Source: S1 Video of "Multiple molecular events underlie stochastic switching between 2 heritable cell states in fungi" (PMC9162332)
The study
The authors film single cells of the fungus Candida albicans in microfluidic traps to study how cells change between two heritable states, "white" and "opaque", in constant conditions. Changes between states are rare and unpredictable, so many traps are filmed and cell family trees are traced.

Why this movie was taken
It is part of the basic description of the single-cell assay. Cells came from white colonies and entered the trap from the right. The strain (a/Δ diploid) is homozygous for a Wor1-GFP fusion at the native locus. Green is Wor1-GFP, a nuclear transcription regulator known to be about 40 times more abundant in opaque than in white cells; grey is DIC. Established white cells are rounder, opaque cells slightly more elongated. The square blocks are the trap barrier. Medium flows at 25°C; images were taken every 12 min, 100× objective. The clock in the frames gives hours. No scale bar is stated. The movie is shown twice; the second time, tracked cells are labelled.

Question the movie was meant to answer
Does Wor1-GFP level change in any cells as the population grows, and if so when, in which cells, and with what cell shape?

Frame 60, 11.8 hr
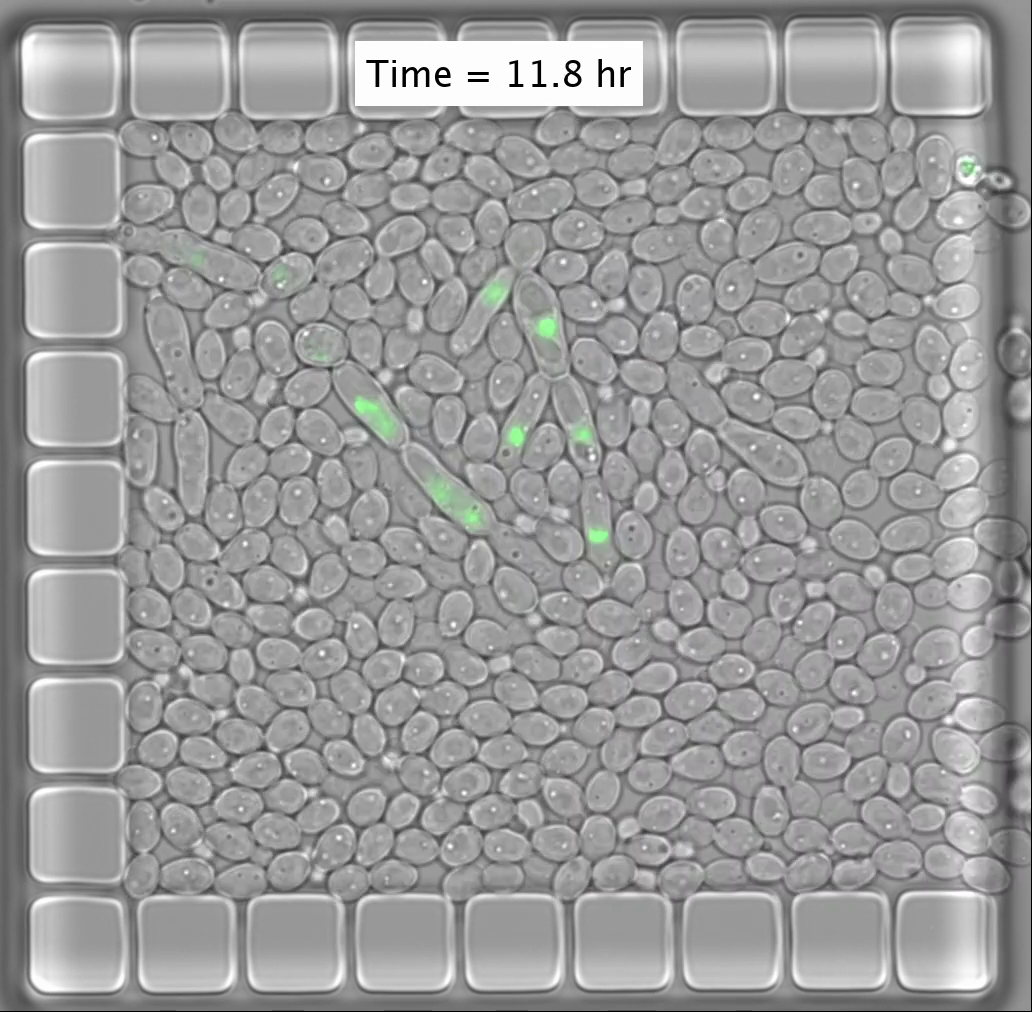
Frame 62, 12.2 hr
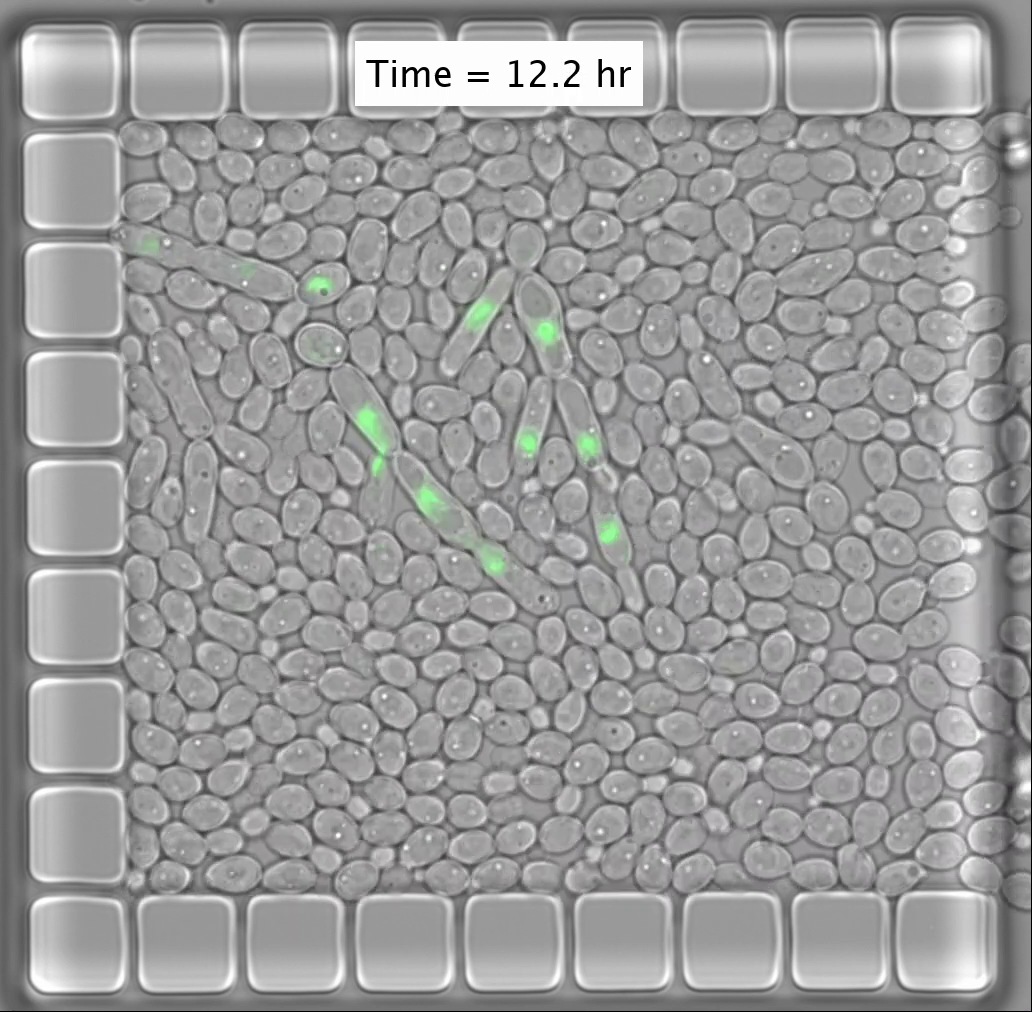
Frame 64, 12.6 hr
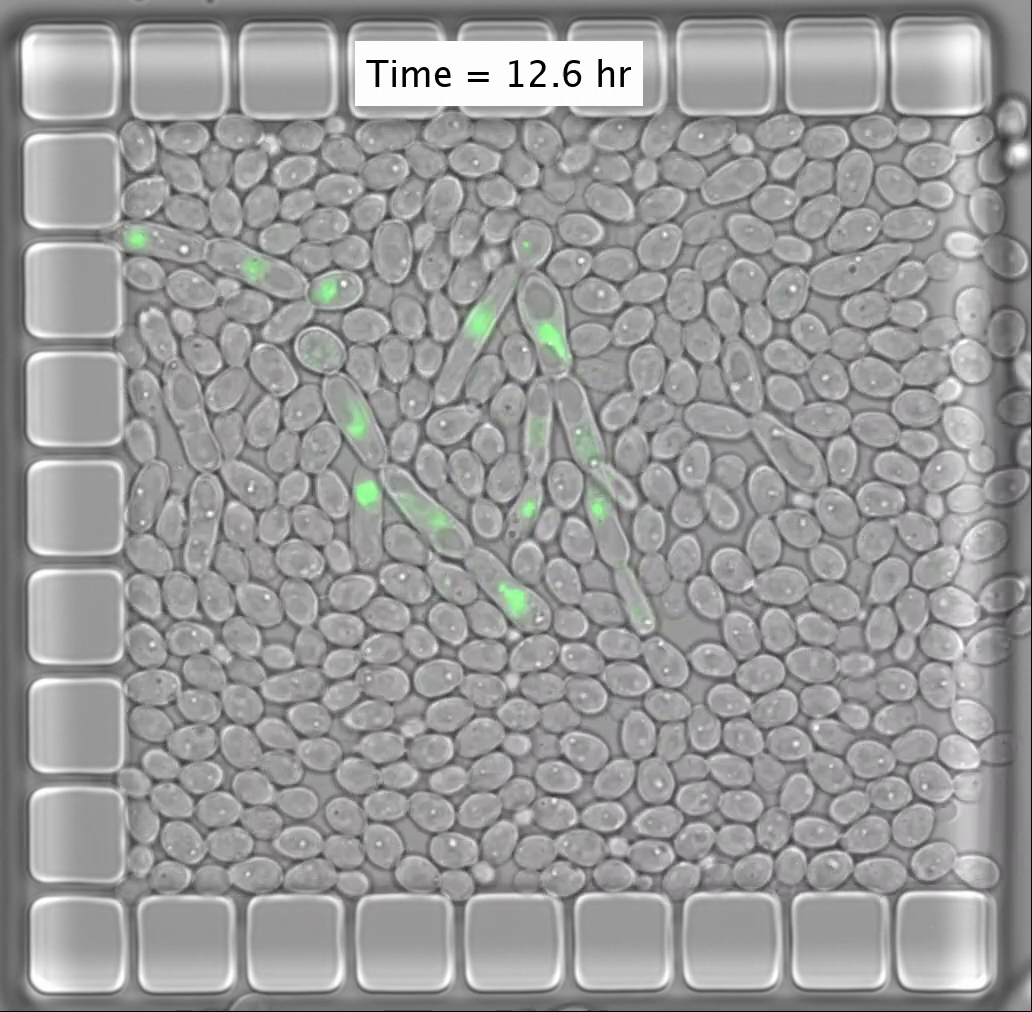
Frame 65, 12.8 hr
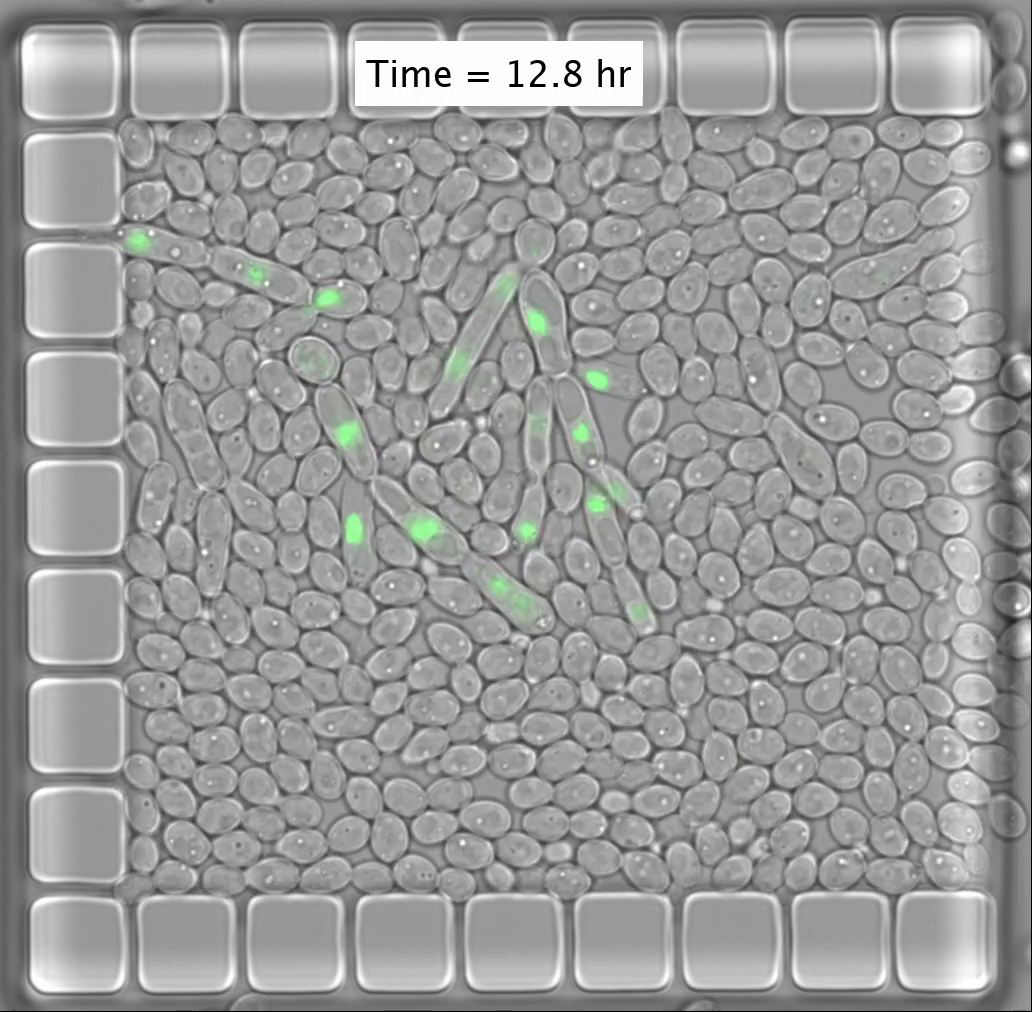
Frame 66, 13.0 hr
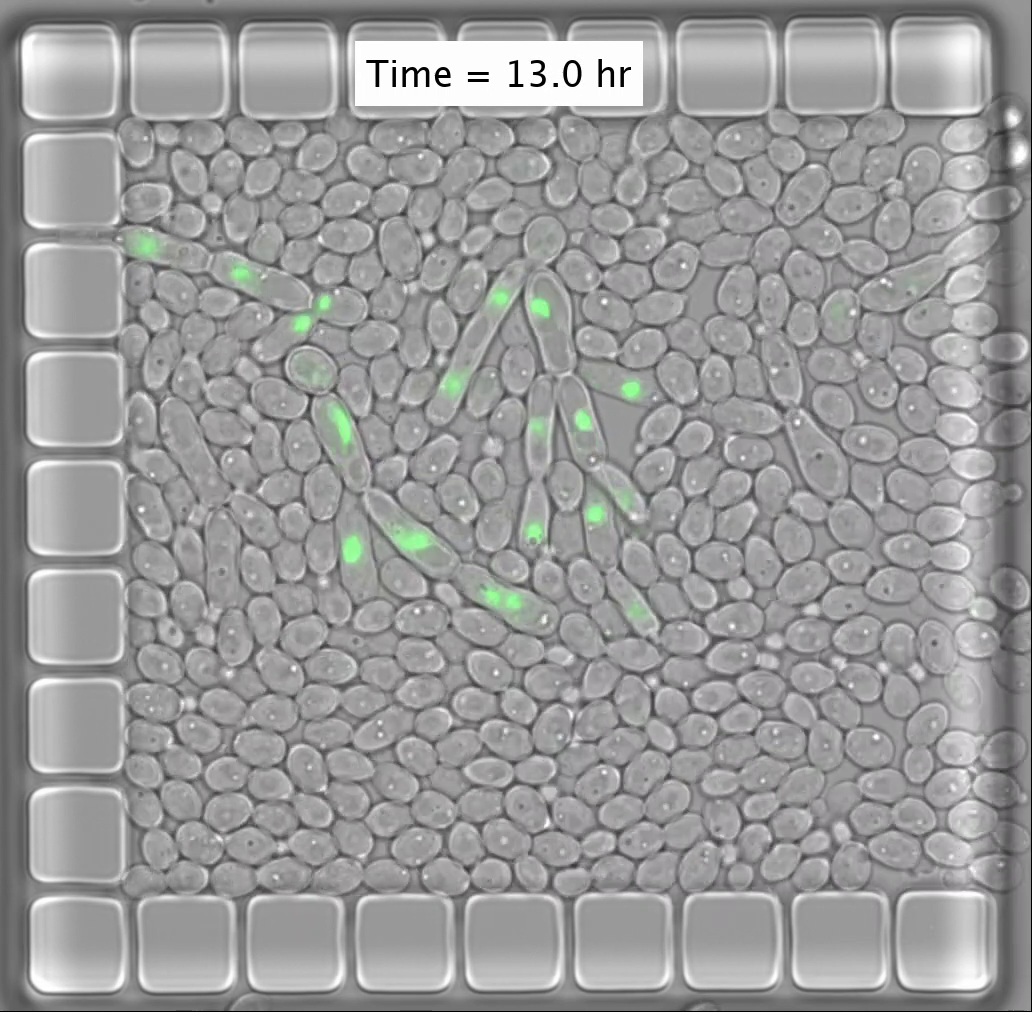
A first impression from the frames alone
The lit nucleus seems to move wholly into the bud, leaving a dark mother and, in one case, a two-nucleus bud. Seen: the upper rounder mother loses signal at 11.2-11.4 hr as her bud lights. That bud then holds two bodies from 12.8 hr while the mother stays nearly dark. The barrier oval does the same at 13.0-13.8 hr: two bodies at the junction become a streak and then one body lying fully in the bud, and the oval stays dark while the bud later divides its nucleus. Known: in C. albicans filamentous growth, nuclei move into the growing tube to divide, but one normally returns to the mother. Inference: polar growth outruns spindle positioning in newly switched cells, so mothers may be left without a nucleus and buds may gain extra genomes. This would be a physical, not regulatory, route for unequal inheritance of the state.

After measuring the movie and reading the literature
Switching mother cells lose their nucleus to buds
In this yeast movie, two mother cells changing state sent their only visible nucleus into a long bud, where it divided and stayed, leaving a dark mother that was not seen to bud again; the authors already report this kind of event.

Whether the dark mothers lack DNA cannot be tested here: there is no DNA marker and only one plane every 12 minutes. What can be seen is where the Wor1-GFP nucleus goes.

In 2 of 14 scored divisions of lit nuclei, the mother ended with no compact lit body; in the other 12, made by five elongated mothers, she kept one. The set was chosen for readable necks and gives no rate.

In the upper family, mother 1.1.2 (labels) has one nucleus until 11.0 h. It is at the neck at 11.2 h and in the bud at 11.4 h, as her signal falls from 20,643 to 433. At 12.8 h two bodies lie inside the bud and neither returns. By eye she makes no bud in the next 4.6 h. In the second case, mother 2's nucleus straddles the neck from 13.0 to 13.6 h, is wholly in the bud at 13.8 h and gives two bodies there at 14.6 h. Her mean signal drops from 51.7 to 0.4. So both buds hold two nuclei, where the first reader saw one.

Two results cut against simple enucleation. Weak speckled green returns in mother 1.1.2, up to 8,467. Another mother, 1.1.2.1, dims about fourfold while keeping her body. Dimness alone is therefore not proof; the visible passage is. I put nuclear loss at about 90%.

S2 shows a matching end state in one cell, which the authors mark as having lost its nucleus.

The finding is already in the source paper. Its text describes division within the elongated daughter, occasional return, retention giving polyploid cells, and mothers that no longer divide. S1 File Fig C shows two losses and one return, and Fig F marks three more cells. Fig D shows this very trap but only for segmentation. The nearest other papers opened are on hyphae and fluconazole.

The first reader's cause, growth outrunning the spindle, is untested. Other long buds received one nucleus and left one behind, so bud length alone does not explain it. Unequal inheritance is not supported as a route to a white lineage, because both mothers had already lit up and then stopped budding.

One detail remains from a single bud. A retained nucleus separates at 14.0 h, re-merges by 14.4 h and later gives three or more bodies. I first overstated its signal; with a neighbour removed it is 1.8-2.4 times its sister's. That fits a double nucleus, or simply two nuclei lying together.

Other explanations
(1) The mother keeps a nucleus that lost Wor1-GFP: about 8%. For: weak green returns in mother 1.1.2, and 1.1.2.1 dimmed about fourfold while keeping its body. Against: one body is followed through the neck, no compact body is left behind, and no bud follows.
(2) Focus hides the mother's nucleus: about 1%. Against: mother outlines and nearby nuclei stay visible.
(3) Late return, as in Fig C panel A, where the nucleus is in the bud at 7.4 h and a body is back in the mother at 9 h: under 5% for case 1 (none in 4.6 h), about 10% for case 2 (2.2 h).
(4) An unseen septum separates the two bodies in the bud: about 15%, mainly late in case 2.

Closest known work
PMC9162332 (source, opened): same phenomenon, strain and reading; only the example cells differ.
PMC4767323 (opened): C. albicans hyphae divide nuclei within a compartment, not across the septal plane, and some cells keep multiple nucleoli; but a sister stayed in the mother cell, growth was serum hyphae, and no white-opaque switch.
PMC3958355 (opened): fluconazole-treated C. albicans form binucleate trimeras and tetraploids by refusion or failed separation (mitotic collapse), like the f71-73 re-merging; differs in the drug and the three-lobed cells.
PMC5797091 (abstract only, checks, not opened): faithful nuclear segregation lost in int1 sep7 mutants.
Left as new: only the single re-merging event, unproven.

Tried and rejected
Mother 1.1 (round, swollen, speckled) as a third S1 case: dark before its bud lit, so transfer cannot be seen; not counted. Bud 1.1.3.1 as binucleate (two bodies f55-58): septa unclear; not counted. Third bud of 1.1.3: mother's signal diffuse at f79; not scored. Fig C as the same cells: rejected on layout and timing. The threefold signal claim: withdrawn after separating the neighbour's nucleus. Exact ploidy from green: rejected, since Wor1 level changes with time and division.

